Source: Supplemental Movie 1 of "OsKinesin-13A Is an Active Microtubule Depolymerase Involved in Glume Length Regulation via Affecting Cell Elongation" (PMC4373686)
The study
The authors characterise a rice mutant, sar1, that carries a mutation in the gene for the kinesin-13 family protein OsKinesin-13A and has small, round grains. They examine cell size, cell walls and microtubules in wild-type and mutant plants.

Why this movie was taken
It is one of two wild-type movies (1 and 3), made for comparison with two sar1 movies (2 and 4). It shows root cells of a transgenic wild-type rice plant expressing EGFP-tagged rice α-tubulin (green), which labels microtubules. Root tips from one-month-old plants were kept in buffer and imaged by spinning disk confocal microscopy; most cells analysed were at the late elongation or differentiation stage. No drug treatment is mentioned. Single panel. Blue arrowheads mark the position of selected microtubules; red arrowheads track their plus ends. The printed clock (minutes:seconds) runs from 00:00 to 01:20 over 123 frames, about 0.65 s apart if evenly spaced. Scale bar 5 µm.

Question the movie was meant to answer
How do individual microtubules behave over time in wild-type root cells?

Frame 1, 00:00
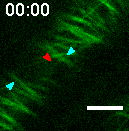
The cortical microtubules of this rice root cell form an array just beneath the plasma membrane, and EGFP-α-tubulin makes their polymer visible. Each is a polar tube of tubulin dimers. In plant cells generally, the plus end alternates between growth and sudden shrinkage as its GTP-tubulin cap is gained and lost, while the minus end is quieter or slowly loses subunits. The array guides cellulose synthases, so its order helps set the direction in which a cell expands. Kinesin-13 proteins in other systems promote depolymerisation at microtubule ends; these wild-type plus ends give the baseline against which sar1 will be judged.

At this moment the array is ordered but patchy. Most microtubules run roughly parallel, and the thicker, brighter strands are probably bundles of several polymers. If the array is transverse, the cell's long axis lies across these strands, though no cell outline confirms this. Between the two denser groups lies a stretch of cortex with little polymer, or one slightly out of focus. At its edge, strands of the first group cross, and a plus-end mark faces the gap. No lone polymer can be followed from this crossing into the gap, so the tracked microtubule may still be hidden among its neighbours. The two position arrowheads face each other across the gap, so they probably bracket the path of one microtubule. One frame cannot show whether its end is growing, paused or shrinking.

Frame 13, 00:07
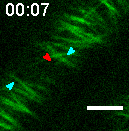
The tracked microtubule is probably just starting to emerge from the first group, adding tubulin at a plus end that faces the polymer-poor cortex. A faint EGFP-α-tubulin trace appears beyond the crossing strand after about 00:05 and reaches roughly 0.7 µm by 00:07. The plus-end mark stands beside this path and does not move, but it is a stationary label rather than a measure of the end, so it does not show a pause.

A new branch from the strand is one explanation: in other plant cells microtubules are often nucleated on the side of older ones, at about 40° on average (PMC4389349). An older microtubule growing out from beneath the strand would look the same, because its origin is hidden there.

A second, fainter lone microtubule already spans the gap, from the first group to the near end of a strand in the second. It lies to the mark's side of the new trace, emerges from the noise only when these seconds are taken together, and does not visibly lengthen or shorten. The surrounding bundles keep their places, as expected if they are anchored to the plasma membrane.

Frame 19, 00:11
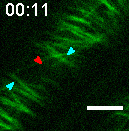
The tracked microtubule is growing into the polymer-poor cortex. Its EGFP-α-tubulin trace now reaches about 1.3 µm past the crossing strand, roughly 0.6 µm more than four seconds earlier. That is about 8 µm per minute, too short an interval for an exact rate but similar to the 7.4 µm per minute measured for plus ends in Arabidopsis cotyledons (PMC5443160).

The plus-end mark steps forward by about 1.3 µm within one frame. No polymer appears that fast; the lattice itself lengthens gradually, so the step belongs to the labelling. The new mark stands beside a part of the path that the visible end has not yet reached.

The older lone microtubule still crosses the gap beside it, close to the mark, and can easily be mistaken for the tracked one. The neighbouring bundles keep their positions, so drift of the whole array does not explain the advance.

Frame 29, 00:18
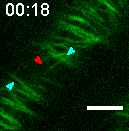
The tracked microtubule keeps adding tubulin and now extends about 2 µm from the crossing strand. Its EGFP-α-tubulin trace gains roughly 0.7 µm over these seven seconds, about 6 µm per minute, along a straight oblique path. The extension builds up progressively when neighbouring frames are taken together, so it is polymer growth rather than an existing microtubule settling into focus. In single frames it stands out suddenly only because a lone microtubule is so dim.

The plus-end mark does not move, which no longer suggests a pause, since the polymer beside it lengthens meanwhile. The growing end is still short of the part of the path level with the mark.

The straight path fits a polymer held against the plasma membrane as it grows, as attachment along the lattice would do. The older lone microtubule remains across the gap, about 1.3 µm away and nearly parallel, and the parallel bundles stay in place.

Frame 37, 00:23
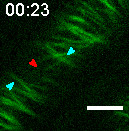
The tracked microtubule continues to grow across the polymer-poor cortex. Its EGFP-α-tubulin trace lengthens from about 2.0 to 2.4 µm in these five seconds, roughly 5 µm per minute and a little slower than before, although the difference is within the uncertainty of so short an interval. The visible end has now come level with the previous plus-end mark, and the mark steps ahead again by about 0.8 µm along the same direction.

Growth without a visible stop implies that the GTP-tubulin cap is being renewed at least as fast as it is lost by hydrolysis. The movie does not show the cap itself; that is known from other systems.

Growth is local to this tip. The older lone microtubule beside it shows no comparable advance, and the parallel bundles stay put.

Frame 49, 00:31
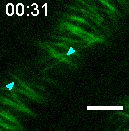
The tracked microtubule is still growing, although its plus-end mark disappears at 00:31. The EGFP-α-tubulin trace lengthens from about 2.4 to 3.3 µm over these eight seconds, roughly 7 µm per minute, and at the moment the mark vanishes the end has just come level with it. The missing mark is therefore not a sign of catastrophe: in Arabidopsis plus ends shrink at nearly 19 µm per minute (PMC5443160), so sustained shrinkage within this interval would have been obvious.

The older lone microtubule is the polymer that becomes hard to follow here. It dims in mid-gap and may have moved slightly out of focus or lost polymer; at this brightness the two cannot be separated. The bundles persist, so nothing suggests a general disassembly.

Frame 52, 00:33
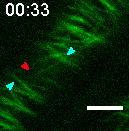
The tracked microtubule keeps growing without interruption. Its EGFP-α-tubulin trace gains about 0.3 µm in these two seconds and now extends about 3.6 µm from the crossing strand, a little more than halfway across the gap. The plus-end mark returns at 00:32, about 1.2 µm further along the same direction, and again stands ahead of the visible end.

Two seconds are too short for an exact rate, but the gain is consistent with the 5 to 7 µm per minute of the earlier growth and needs no acceleration. The larger step of the mark covers the distance to a later position, not growth already completed.

The lattice behind the tip stays visible back to the first group, so there is no sign of severing or of rapid loss from the trailing end. The surrounding bundles stay put.

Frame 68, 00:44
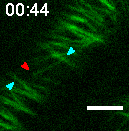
The tracked microtubule grows quickly at first and then nearly stops in mid-gap. Its EGFP-α-tubulin trace lengthens from about 3.6 to 4.3 µm by 00:39, then changes by less than 0.1 µm until 00:44. A halt of about five seconds is long enough to count as a brief pause by the criterion used for Arabidopsis (PMC4715342), though very slow addition would look the same.

No strand is visible across its path here, so an encounter with another microtubule is not an obvious cause. A chance change in the state of the tip, or a local difference in attachment to the cortex, is possible; neither is reported by tubulin alone. The end does not retreat, so the cap was not lost for long enough to start visible shrinkage.

The plus-end mark stays fixed throughout, during both the growth and the pause. The bundles hold their places, and the older lone microtubule still lies across the gap.

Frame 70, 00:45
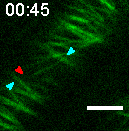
The tracked microtubule does not visibly change during this second. Its EGFP-α-tubulin trace still ends about 4.4 µm from the crossing strand, so the brief mid-gap pause may be continuing.

Only the plus-end mark moves, stepping about 1 µm toward the second group. Since the visible end has just come level with the previous mark, the new one points to where the authors place the end next and does not record polymer added within this second. Averaging it over the 13 seconds since the last step gives 4 to 5 µm per minute, which hides the fast growth and near stop within that time.

The parallel bundles stay in place.

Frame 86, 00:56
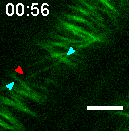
The tracked microtubule recovers from its mid-gap pause and is growing again. Its EGFP-α-tubulin trace lengthens from about 4.4 to 4.7 µm by 00:50 and to about 5.1 µm by 00:56. The average is close to 4 µm per minute, slower at first and faster in the last few seconds. The end never retreated during the pause, so this is resumed growth rather than rescue after catastrophe.

The visible end is still more than 1 µm short of the first strand of the second group, so contact with that strand cannot explain the slow growth. Variation along the cortex in tubulin supply, membrane attachment or end-binding proteins could, but none of these is labelled.

The lattice behind the tip varies in brightness from frame to frame by about as much as the noise, without progressive loss. The older lone microtubule still runs nearly parallel about 1.3 µm away, and the bundles hold their places.

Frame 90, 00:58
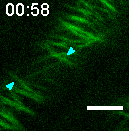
The tracked microtubule is growing quickly toward the second group. Its EGFP-α-tubulin trace gains roughly 0.35 µm in these two seconds and ends about 5.5 µm from the crossing strand, still nearly 1 µm short of the first strand ahead. The plus-end mark disappears at 00:58, just as the visible end comes level with it, so the missing mark again is no evidence of catastrophe.

The path will meet that strand steeply, at about 65 to 70°. In other plant cells shallow encounters favour bundling, whereas steep ones end in crossover or catastrophe (PMC4715342). A collision is therefore a real test of this plus end, but it has not happened yet.

The lattice stays continuous back to the first group, and the bundles hold their places.

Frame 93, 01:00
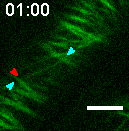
The tracked microtubule is still growing, and its plus end is now about half a micrometre from the first strand of the second group. The EGFP-α-tubulin trace gains roughly 0.3 µm over these two seconds and reaches about 5.8 µm, in line with the 7 µm per minute of the last several seconds. The plus-end mark returns at 01:00 beside that strand, about 0.75 µm further on, and so points to the contact before the visible end arrives there.

The trace runs straight toward the facing position arrowhead on the far side of the gap, which supports the view that the two arrowheads bracket this one microtubule.

Crossover, stalling and catastrophe all remain possible, because the steep encounter is still ahead. The parallel bundles stay in place.

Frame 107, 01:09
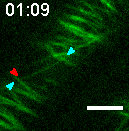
The tracked microtubule reaches the first strand of the second group and stops lengthening there. Its EGFP-α-tubulin trace extends to about 6 µm by 01:04 to 01:05, within a few tenths of a micrometre of that strand, and then holds through 01:09. At the roughly 7 µm per minute seen just before, another half micrometre would have been added in those last seconds, yet no new polymer appears beyond the strand.

A stall against the strand fits this best: in Arabidopsis, microtubules that collide with another often pause before their fate is decided, probably because the barrier resists the growing tip (PMC4715342). A chance pause at this place is possible, and a dim tip passing over or beneath the bright strand could be hidden for a while.

The lattice stays visible along its length, with only frame-to-frame noise, so there is no shrinkage. The older lone microtubule still lies nearly parallel, and the bundles hold their places.

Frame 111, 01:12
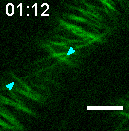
The tracked microtubule remains stalled at, or just short of, the first strand of the second group. Its EGFP-α-tubulin trace still spans the gap, and its visible end has moved by no more than about 0.3 µm, a change too small to separate from noise beside the bright strand. The plus-end mark disappears again by 01:12, without any step backward and without sustained shrinkage of the polymer.

Some seven seconds of contact are not unusual. In Arabidopsis, plus ends that eventually undergo catastrophe at a barrier first pause for 19 seconds on average (PMC4715342), so persistence this long does not show that the microtubule has been stabilised. Small losses and gains of tubulin at the tip could be going on below what can be resolved here.

No polymer is visible beyond the contact, so crossover remains unsupported. The older lone microtubule is still present, and the bundles stay in place.

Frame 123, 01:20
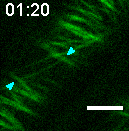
The tracked microtubule ends the movie still in contact with, or just short of, the second group. Its EGFP-α-tubulin trace spans about 6 µm from the crossing strand, as it did at 01:05, and is at least as bright near its end as before. About 15 seconds of stalling with neither shrinkage nor new polymer beyond the strand argue against catastrophe so far. They do not settle the outcome, because pauses of this length precede both continued growth and catastrophe in other plant cells.

The older lone microtubule, about 1.3 µm away and nearly parallel, also still crosses the gap. It has shown no sustained growth or shrinkage, so its polarity remains unresolved. Two neighbouring microtubules, one recently grown and one long-lasting, thus share the same oblique direction across the main array.

The bundles keep their positions while some of their strands brighten or dim, so they are stable but not wholly static. This is one wild-type example of growth, a brief pause, renewed growth and a probable stall, too few events for a catastrophe rate.

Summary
EGFP-α-tubulin shows a cortical array in which stable, probably bundled microtubules coexist with a dynamic lone one. The bundles keep their positions, presumably anchored to the plasma membrane, although some strands brighten or dim. They leave a polymer-poor stretch of cortex between two groups.

One microtubule emerges from the first group after about 00:05 and adds tubulin at its plus end, crossing this stretch obliquely. It extends about 2 µm by 00:18, 3.3 µm by 00:31 and 4.3 µm by 00:39, at roughly 6 to 7 µm per minute. It nearly stops from about 00:39 to 00:45, resumes slowly, and grows at about 7 µm per minute again from 00:52 to 01:00. It reaches the first strand of the second group at 01:04 to 01:05. The plus-end marks step ahead of the visible end and lapse as the end comes level with them, so they do not show jumps or catastrophes.

From 01:05 to 01:20 the microtubule neither clearly shortens nor extends past the second group, so it has probably stalled. A fainter, nearly parallel microtubule spans the gap from the start.

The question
The movie answers it partly. The visible polymer advances from about 1.3 µm at 00:11 to 6 µm at 01:05, an average near 5 µm per minute that includes a brief mid-gap pause; the marks independently cover about 5 µm. The faster phases are close to the 7.4 µm per minute reported for Arabidopsis (PMC5443160). A probable stall follows at the steep contact, about 65 to 70°. No catastrophe, sustained shrinkage or rescue is visible, so their rates can't be estimated, and minus-end behaviour is unresolved. The companion wild-type movie (3) differs: the authors' marks there step forward and then back, so this movie alone can't represent wild-type roots. The effect of OsKinesin-13A cannot be judged without sar1 and many more tracks.

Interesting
1. The plus end arrives at full speed and stops at the first strand of the second group (01:05 to 01:20). The strand may block it, or the pause may be coincidental. In Arabidopsis most catastrophes at such encounters follow a pause, of 19 seconds on average, and crossovers are commoner still (PMC4715342); this movie ends after about 15 seconds. Confidence is moderate that it stalls, low about why. Longer movies scoring many encounters by angle, with an EB1 plus-end marker, would separate stalling, crossover and catastrophe.

2. The new microtubule runs nearly parallel to an older one, about 1.3 µm apart, across the main array (from 00:07). Both may have branched from neighbouring sites at similar angles, or simply follow the same cortical path. I'm fairly sure of the geometry and unsure of the origin, which the bundle hides. A γ-tubulin complex marker would test for branching, and severing by katanin could be followed at the same sites.

3. Growth is uneven: the end nearly stops in mid-gap from 00:39 to 00:45, with no strand visible across its path, then resumes without shrinking. Random change at the tip is the simplest explanation; a local attachment site or a brief interaction with a regulator such as kinesin-13 is possible. Confidence is moderate for the slowdown and low for its cause. Imaging the tubulin together with EB1 or tagged OsKinesin-13A would show whether the cap or the motor changes at such pauses.

